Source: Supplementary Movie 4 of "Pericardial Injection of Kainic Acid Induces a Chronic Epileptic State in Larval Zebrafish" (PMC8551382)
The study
The authors inject kainic acid, a compound used in rodents to model epilepsy, into the pericardium of zebrafish larvae (nacre background) 3 days after fertilization, and examine the brain and behaviour over the following days.

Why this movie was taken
It is the control for movies of kainic acid-injected larvae. The larva received vehicle only (phosphate buffer with 5% dextran rhodamine B, an injection tracer). It is free in embryo medium in a glass well (inner diameter 7 mm, depth 2 mm), seen under a stereomicroscope. Single greyscale view; no fluorescent marker is shown. The methods state 20 s of filming, 100 ms exposure and 200 ms interval; the file has 304 frames, so the real time per frame is uncertain. No clock or scale bar is visible in the frames seen. The larva's exact age is not stated.

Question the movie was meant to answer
How does a vehicle-injected larva move and hold its posture in the well, as a reference for treated larvae?

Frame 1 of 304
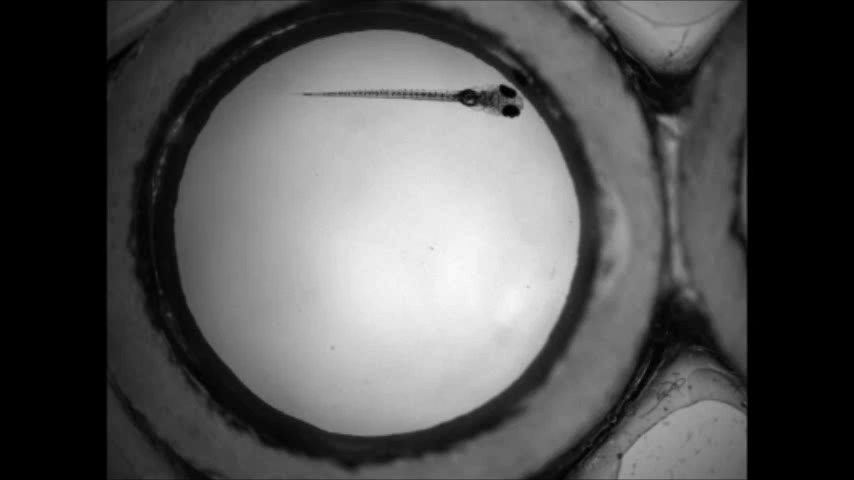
The larva's brainstem and spinal cord run the behaviour tested here. In zebrafish larvae generally, hindbrain reticulospinal neurons trigger brief swim bouts, which spinal circuits shape: excitatory interneurons drive motor neurons while crossed glycinergic inhibition makes left and right trunk muscles alternate. Between bouts the body rests straight. Balance is active: larvae are front-heavy and unstable, and correct tilt with otolith-driven reflexes (PMC13678715, PMC10006170). Kainic acid would overdrive this network through AMPA/kainate-type glutamate receptors. This larva received only vehicle, so it tests whether injection and tracer alone leave swimming and posture intact.

At this moment the larva rests dorsal side up, with its head close to the well wall. Both eyes show on either side of the head, so it has not rolled onto its flank, although the wall-side eye looks narrower than the other, which may mean a slight lean. The trunk and tail lie straight, with no sustained bend that would suggest one-sided muscle contraction. The dark-rimmed round body behind the head is probably an inflated swim bladder, which would offset its weight. The eyes are dark because nacre fish lack skin melanophores but keep retinal epithelium pigment; the pale body reveals the regular segments of the trunk. One frame cannot tell a pause from a glide, or show whether it responds to the wall.

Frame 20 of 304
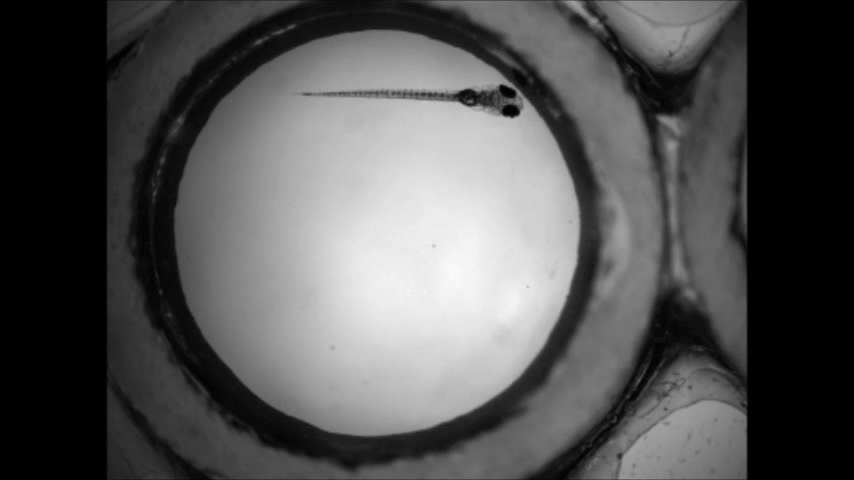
The larva is at rest between bouts. The earlier question of pause or glide is settled, because head, trunk and tail tip keep the same place and heading throughout. Water drag stops a fish this small within a fraction of a second, so a glide would have shown as a forward shift. Each image is stored three times, so at the stated 200 ms interval this pause has lasted about 1.3 s. Its spinal swim circuits are therefore probably silent, with no descending drive strong enough to start a tail beat. No twitch, bend or eye movement appears, so nothing here suggests seizure-like motor firing.

The larva keeps its balance without visible swimming. Larvae are unstable when still and recover from roll with small vestibular bends near the swim bladder (PMC10006170), so either such fine corrections or contact with the glass is probably helping. Stillness alone does not prove a healthy motor system, since a paralysed larva would also lie still; a spontaneous bout is needed to show that.

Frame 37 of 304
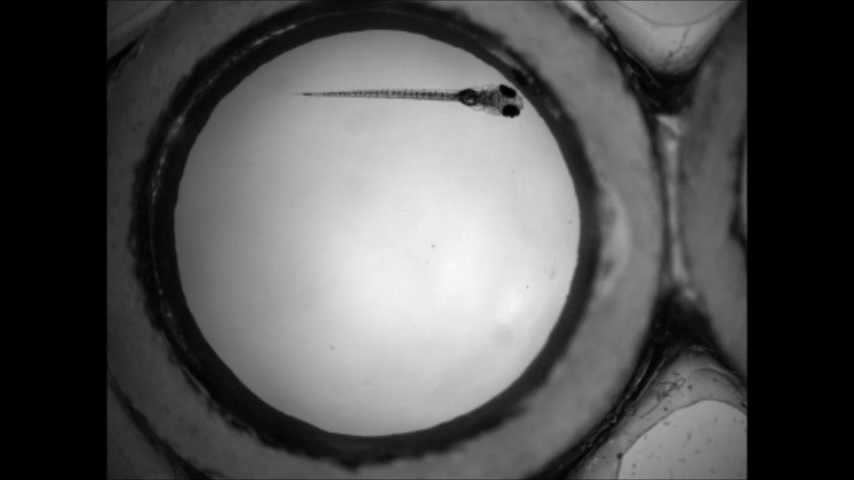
The larva stays in the same pause: head, trunk and tail tip have not moved, the heading is the same, and both eyes still show on either side of the head. A swim bout would normally leave a larva displaced or turned, so one is unlikely to have been missed, though a tiny twitch that returned to rest between images could have been.

The continued stillness says a little about timing. In other work freely swimming larvae average roughly 1 to 2 s between bouts, with a wide spread (PMC6783269). The pause so far spans about 2.5 s, so it is not clearly abnormal. The hindbrain drive that starts bouts is probably still below threshold, and the straight tail shows no sustained one-sided contraction. Whether this larva can swim after vehicle injection remains untested.

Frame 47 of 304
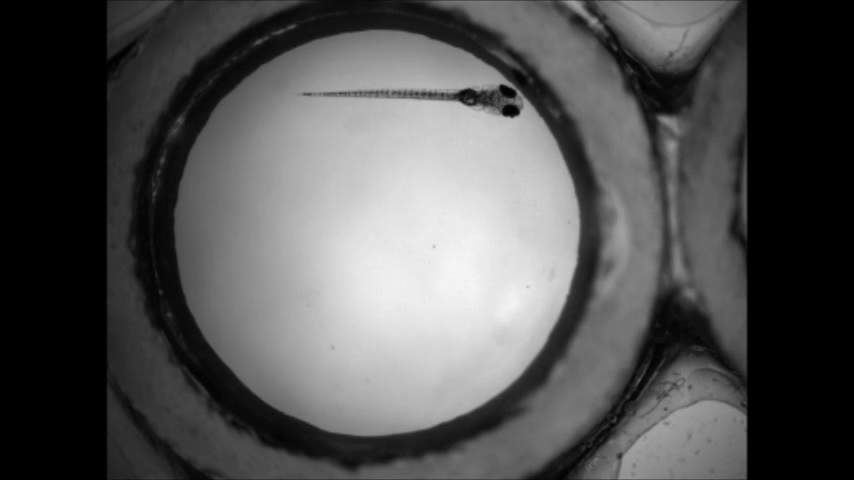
The larva is still in the same rest period, now about 3 s long. Its head stays beside the wall, the tail stays straight, and no tail beat, turn or roll appears, so the swim circuits have probably still not been recruited.

The head has not shifted by even 0.01 mm, and the body does not tilt further. Because larvae are front-heavy and drift nose-down during long inactivity (PMC13678715), such fixity is hard to explain by passive balance; the larva may be resting on the glass or leaning on the wall, since the top view does not show its depth, or it may be making corrections too fine to see. Nearness to the wall does not trigger an escape or turn here. That fits a larva that has settled at the edge, as zebrafish larvae often do, but it could equally reflect low responsiveness. Control posture is therefore documented so far, while control swimming is not.

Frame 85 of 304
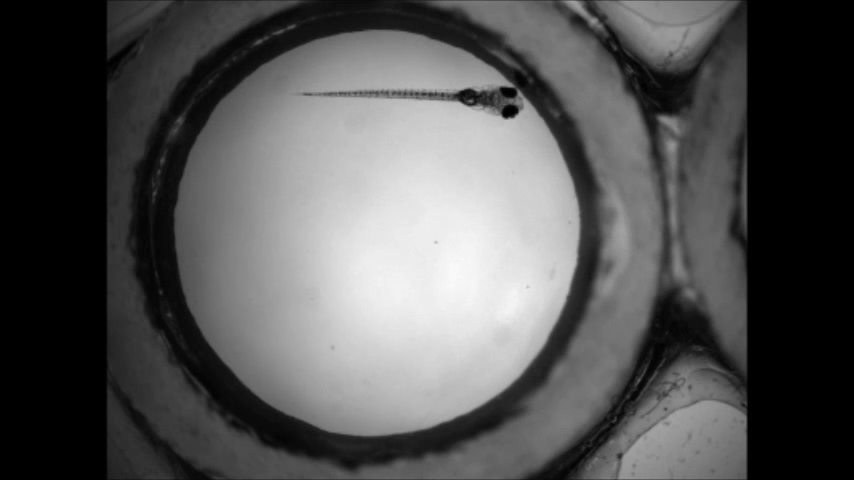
The larva's trunk stays at rest, but its eyes make a quick joint movement, so its brainstem motor circuits are active. About 4.5 s into the rest, between two successive images (200 ms or less), both eyes rotate by about 20° in the same sense: the eye nearer the wall swings outward at its front edge, and the other swings inward, which turns gaze toward the wall. They keep this new angle to the end, while head and body do not turn, which argues against a vestibular reflex to head rotation.

This is probably a spontaneous saccade; in other work stationary larvae make large conjugate saccades, likely to scan their surroundings (PMC7618497). In larval zebrafish generally, abducens neurons drive the lateral rectus of one eye and, through internuclear neurons, the medial rectus of the other, and a hindbrain integrator holds the new position.

The movement makes complete paralysis or general unresponsiveness less likely. Spinal swimming remains untested after about 5.6 s of trunk rest.

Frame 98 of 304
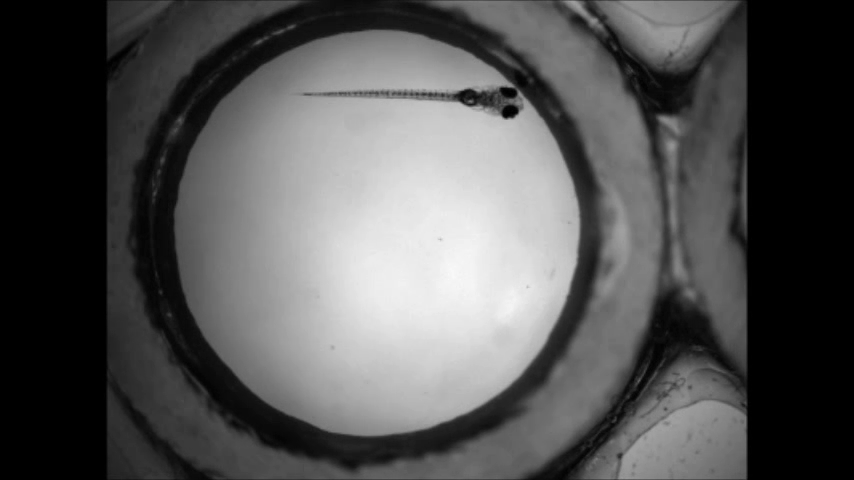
The larva stays in the same trunk rest, now about 6.5 s long, with no tail beat, turn or roll. Its eyes keep roughly the angle they reached in the earlier joint movement, with no clear return over the roughly 0.9 s of this interval. This fits the idea of a saccade followed by fixation: in larval zebrafish generally, hindbrain integrator neurons keep firing after the saccade burst and so keep the eye muscles under steady tension. A small drift back toward centre would be hard to see at this resolution.

A tiny particle in the medium creeps about a tenth of a millimetre while the larva keeps its place. The water is therefore probably not perfectly still, which slightly favours a larva resting on the glass or touching the wall, although the particle may be at another depth. Spinal swimming is still untested.

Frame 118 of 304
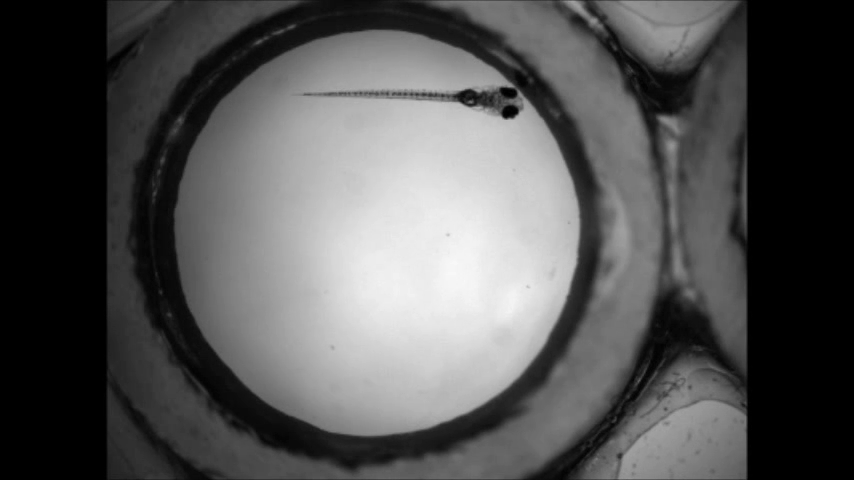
The larva does not visibly change: it remains in the same trunk rest, now about 8 s long. Head, trunk and tail tip keep their places, so neither a swim bout nor a sustained contraction is evident. Both eyes stay near the angle reached in the earlier joint movement, with no clear second saccade, so the eye-holding circuits probably still keep a steady drive on the eye muscles.

Two specks in the medium creep the same way by roughly 0.15 mm while the larva stays put. This strengthens the case for slow water flow and for a larva held by the glass or wall, although flow may differ at its depth. Its stillness is therefore weaker evidence for active or buoyant station-keeping. This is a long pause compared with the 1 to 2 s averages reported for freely swimming larvae (PMC6783269), though such pauses vary widely. Spinal swimming remains untested.

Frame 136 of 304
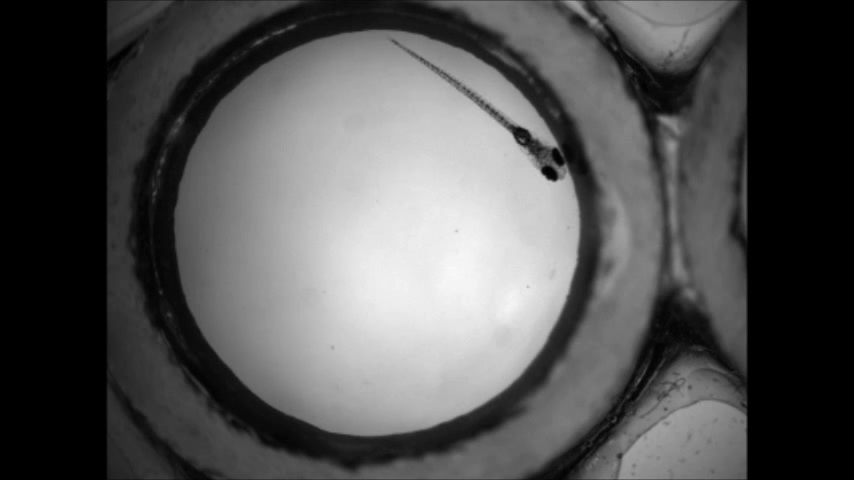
The larva's swim circuits now fire: between two successive images, 200 ms apart, the larva turns by about 36° away from the wall it faced and carries its head about 1.3 mm along it. The well stays fixed and nearby specks barely shift, so this was self-propelled. Hindbrain drive probably crossed threshold and recruited the spinal circuits, with stronger contraction on the inside of the turn. The tail beats themselves fall between images, and a routine turn cannot be told from a mild wall-evoked response.

The larva then stops cleanly and stays at rest for the remaining 1.1 s, its tail straight and both eyes visible. One turn without repeated flexion or loss of balance argues against convulsive firing. It also settles the open question: vehicle injection has not abolished swimming or the return to posture.

Relative to the body, gaze has swung about 20° toward the turn, reversing the earlier saccade. This fits a saccade coupled to the turn: in other work larvae pair body turns with conjugate saccades to the same side (PMC7618497), and most turns follow gaze direction (PMC5608914).

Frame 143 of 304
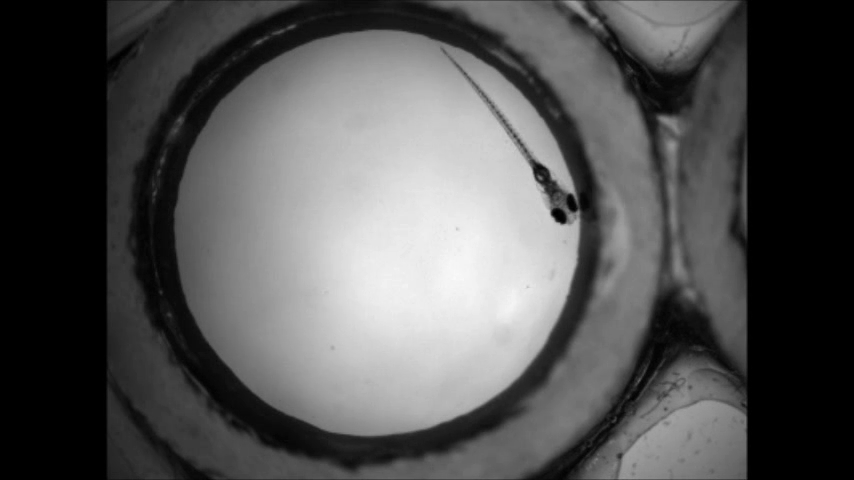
The larva's swim circuits fire again, this time catching a tail beat in progress. Its caudal trunk muscles contract more strongly on the side away from the wall, bending the tail while the front trunk stays fairly straight. The tail is blurred by its own motion, and the pectoral fins flare beside the swim bladder. The head has already advanced about 0.65 mm; the larva then gains nearly 0.2 mm more and straightens. A total turn of only about 15° keeps it along the wall, so this is probably a slow scoot-type bout, in which larvae generally recruit mainly slower motor units.

The bout took less than about 0.4 s, following roughly 1.2 s of rest. A brief bend, a clean stop and a return to straight rest fit ordinary bout swimming and argue against sustained, convulsive contraction.

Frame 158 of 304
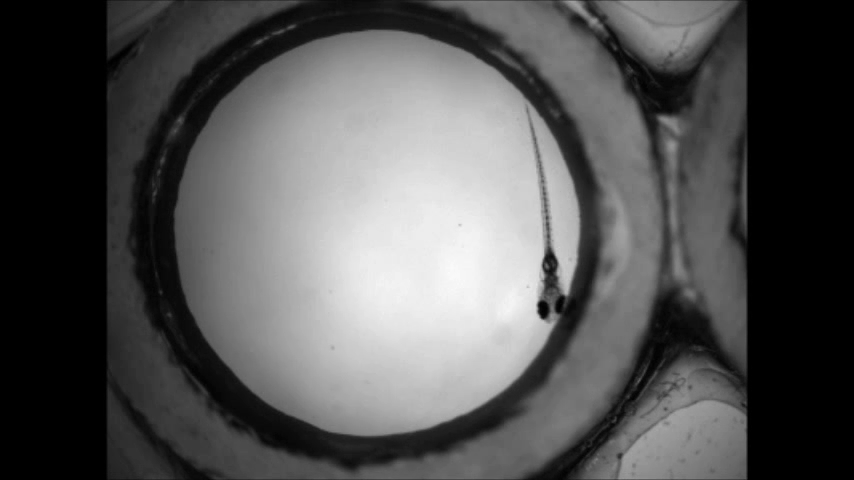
The larva's swim circuits rest for about 1 s, then fire a third bout. Mid-bout the body arcs to the side away from the wall, with the caudal tail smeared by motion and a pectoral fin extended on that side. The head has already swung by most of the final turn of roughly 30°, and has moved about 1 mm; it then gains about 0.7 mm more. Early turning followed by propulsion suggests that descending drive first biased contraction toward the inner side, probably followed by more even left-right beating. Larval tails generally beat at tens of hertz, so one 100 ms exposure blends several beats and cannot show their alternation.

This turn is larger than in the previous scoot and follows the well's curve, so wall contact or vision may have steered it, although the wall could also have deflected the head. The larva again ends straight, with both eyes visible. Three bouts, each starting about 1.2 s after the last, after a long pause suggest a switch to active exploration, with no sign of convulsion.

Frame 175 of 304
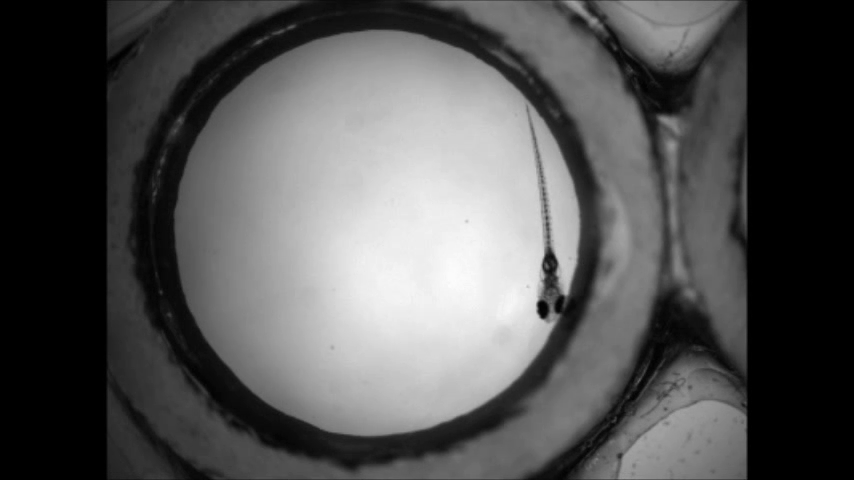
The larva's swim circuits fall silent again after the third bout. For about 1.1 s, its head, trunk and tail tip keep their places, with no turn, twitch or roll, so descending drive has probably dropped back below threshold.

The water is still settling around it. A speck in mid-well, away from the larva, travels about 0.13 mm, fast at first and almost stopped by the end. This looks like flow stirred by the tail beats and damped by viscosity, which in water 2 mm deep should take about half a second to a second or two, depending on whether the surface is free. The earlier drift came before any visible swimming and needs another cause, such as convection.

The larva shows no matching drift, perhaps because it touches the wall or floor. The pause already equals or exceeds those between the recent bouts, so my suggested switch to active exploration may have been only a short cluster. Quiet, straight rest after three bouts still argues against after-discharge.

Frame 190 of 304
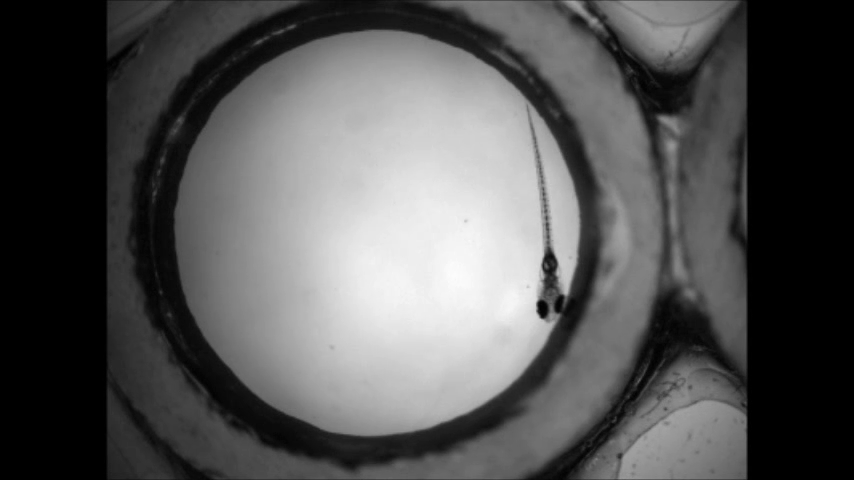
The larva's spinal swim circuits stay silent, so the pause since the third bout has lasted about 2 s, roughly twice the gaps within the recent run of bouts. Head, trunk and tail tip hold their places, and the eyes show no clear new saccade. This supports a short cluster of bouts over a lasting switch to exploration. Descending drive has probably fallen below threshold again, and the lack of any late twitch or bend gives no hint of delayed after-discharge.

The mid-well speck now creeps only about 0.01 to 0.02 mm, as expected once viscosity has damped the flow stirred by swimming. With the water this still, the lack of drift no longer requires contact with the wall or floor. Posture is another matter: larvae are unstable when inactive (PMC13678715), so contact or fine vestibular correction is still the likelier reason that the body does not tilt. The near-stillness also weakens my suggestion that steady convection caused the drift before the first bout, although convection can vary with time and depth.

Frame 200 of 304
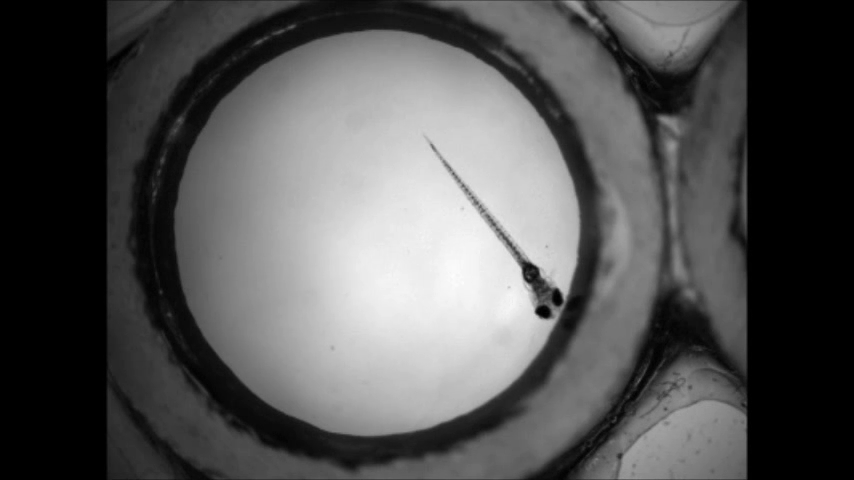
The larva's swim circuits end the roughly 2.4 s pause with a fourth bout, but this one pivots the body instead of carrying it forward. The head stays beside the wall while trunk and tail sweep toward mid-well, turning the larva about 30° toward the wall, against the well's curve. Mid-bout, most of the turn is done, the caudal tail is blurred and curled toward the wall side, and pectoral fins are extended. Descending drive was therefore probably biased toward that side, although one exposure cannot give the beat order. The wall may have blocked the snout.

In the same 200 ms the eyes converge: the angle between their long axes opens from about 15 to 20° to about 45 to 50°, mainly because the eye farther from the wall rotates inward, and it stays there. A slight change of head tilt may add to this. In other work hunts begin with a convergent saccade paired with a turn (PMC7618497), but convergence also occurs without prey (PMC7561354). No prey is visible; a drifting speck or a reflection in the glass is a possible target.

A turn into the wall makes wall avoidance an unlikely trigger. The larva is straight within about 0.4 s, so this again looks like bout swimming, not convulsion.

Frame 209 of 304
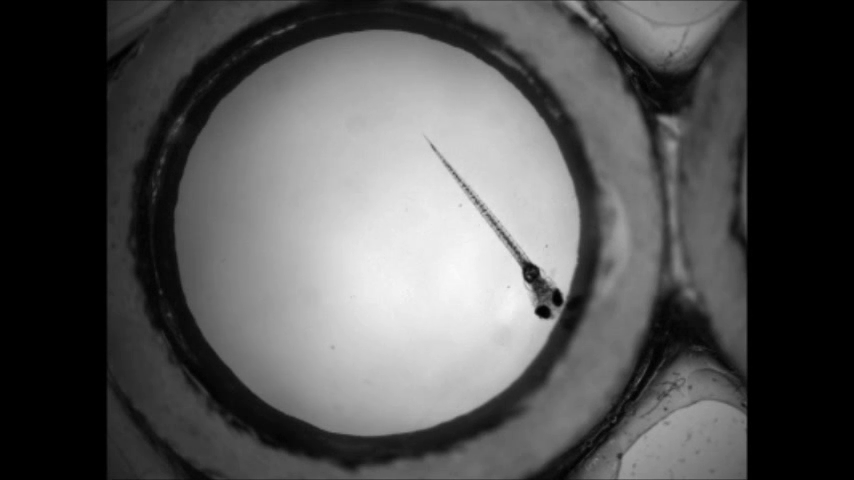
The larva's swim circuits are quiet again after the pivot. For about 0.6 s, its head, trunk and tail tip keep their places, and its tail stays straight. Descending drive has therefore probably fallen back below threshold, with no twitch or repeated bend to suggest after-discharge, although 0.6 s is too short to judge the length of the pause. The eyes stay converged, so the medial rectus muscles of both eyes probably remain under raised tension while the trunk is silent.

The larva remains facing the wall, its snout at or very near the glass, without turning away. Sustained contact, if there is any, is therefore not enough to trigger an immediate escape, which fits the earlier view that wall avoidance did not drive the pivot.

A speck beside the trunk creeps about 0.06 mm while those near the head hardly move, probably the last of the flow stirred by the tail sweep. The larva does not drift with it.

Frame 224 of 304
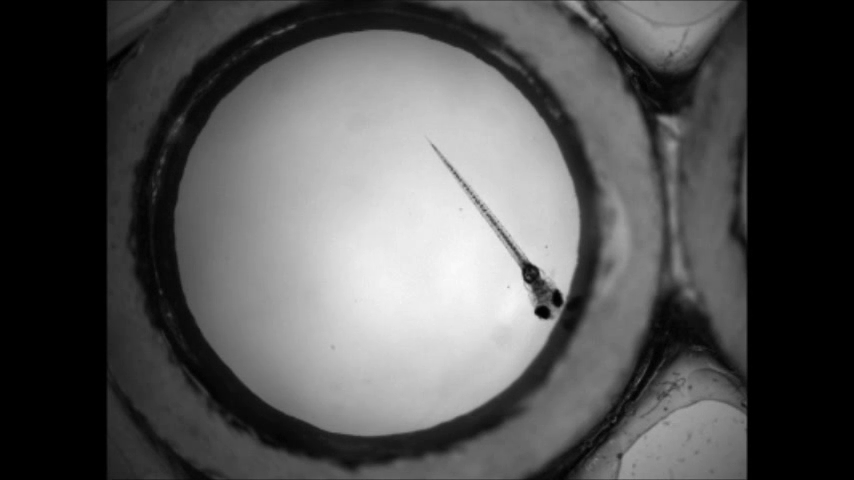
The larva's swim circuits stay below threshold, so the pause since the pivot has reached about 1.6 s or a little more. This is longer than the gaps within the earlier run of bouts but not yet as long as the 2.4 s pause before the pivot. The head remains at the wall with both eyes visible. The eyes stay converged with no clear new saccade; in other work such high vergence is sustained throughout prey tracking (PMC7618497), though here nothing shows a target.

The only other change is slight: the tail tip shifts by about 0.05 mm, without a bend or beat, while the head keeps its place. A speck beside the trunk creeps about as far in a similar direction, so the tail was probably carried passively by weak local flow, although a small change in muscle tone could look the same. If so, relaxed trunk muscles are not resisting the water, and the earlier statement that the larva does not drift may hold only for its head. Nothing suggests delayed after-discharge.

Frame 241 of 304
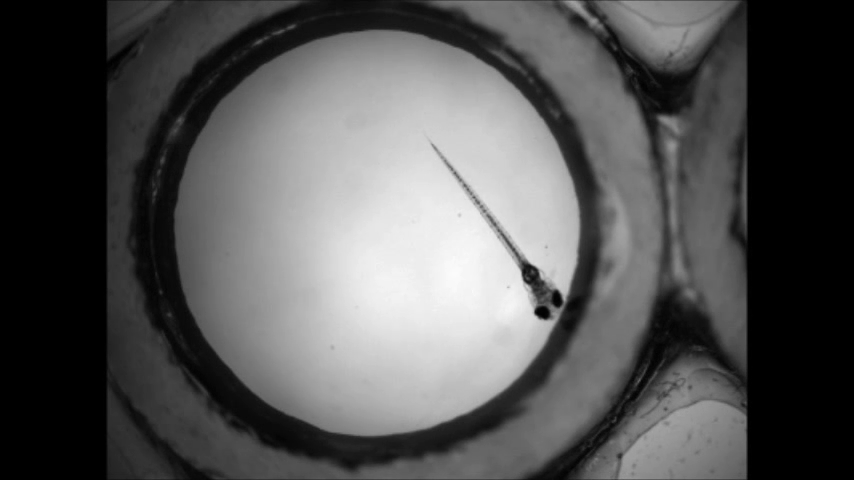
The larva's swim circuits remain below threshold: the pause since the pivot is now nearly 3 s, the longest since bouts began. Head, trunk and tail tip keep their places to within about 0.03 mm, both eyes stay visible and converged, and there is no clear saccade. Together with the long opening rest, this suggests irregular, probably spontaneous bout initiation, with no late after-discharge.

A speck beside the trunk creeps steadily by about 0.1 mm, roughly toward the head end, while specks near the head barely move. Flow left by the pivot should have died away or be slowing by now, and this creep does not slow, so my earlier attribution of it to the tail sweep looks doubtful; weak local convection is one alternative. Fin beating is less likely, given the still specks near the head. Because the larva does not follow the speck this time, passive drift is also a weaker explanation for its earlier small tail shift, and the head may be held by the glass.

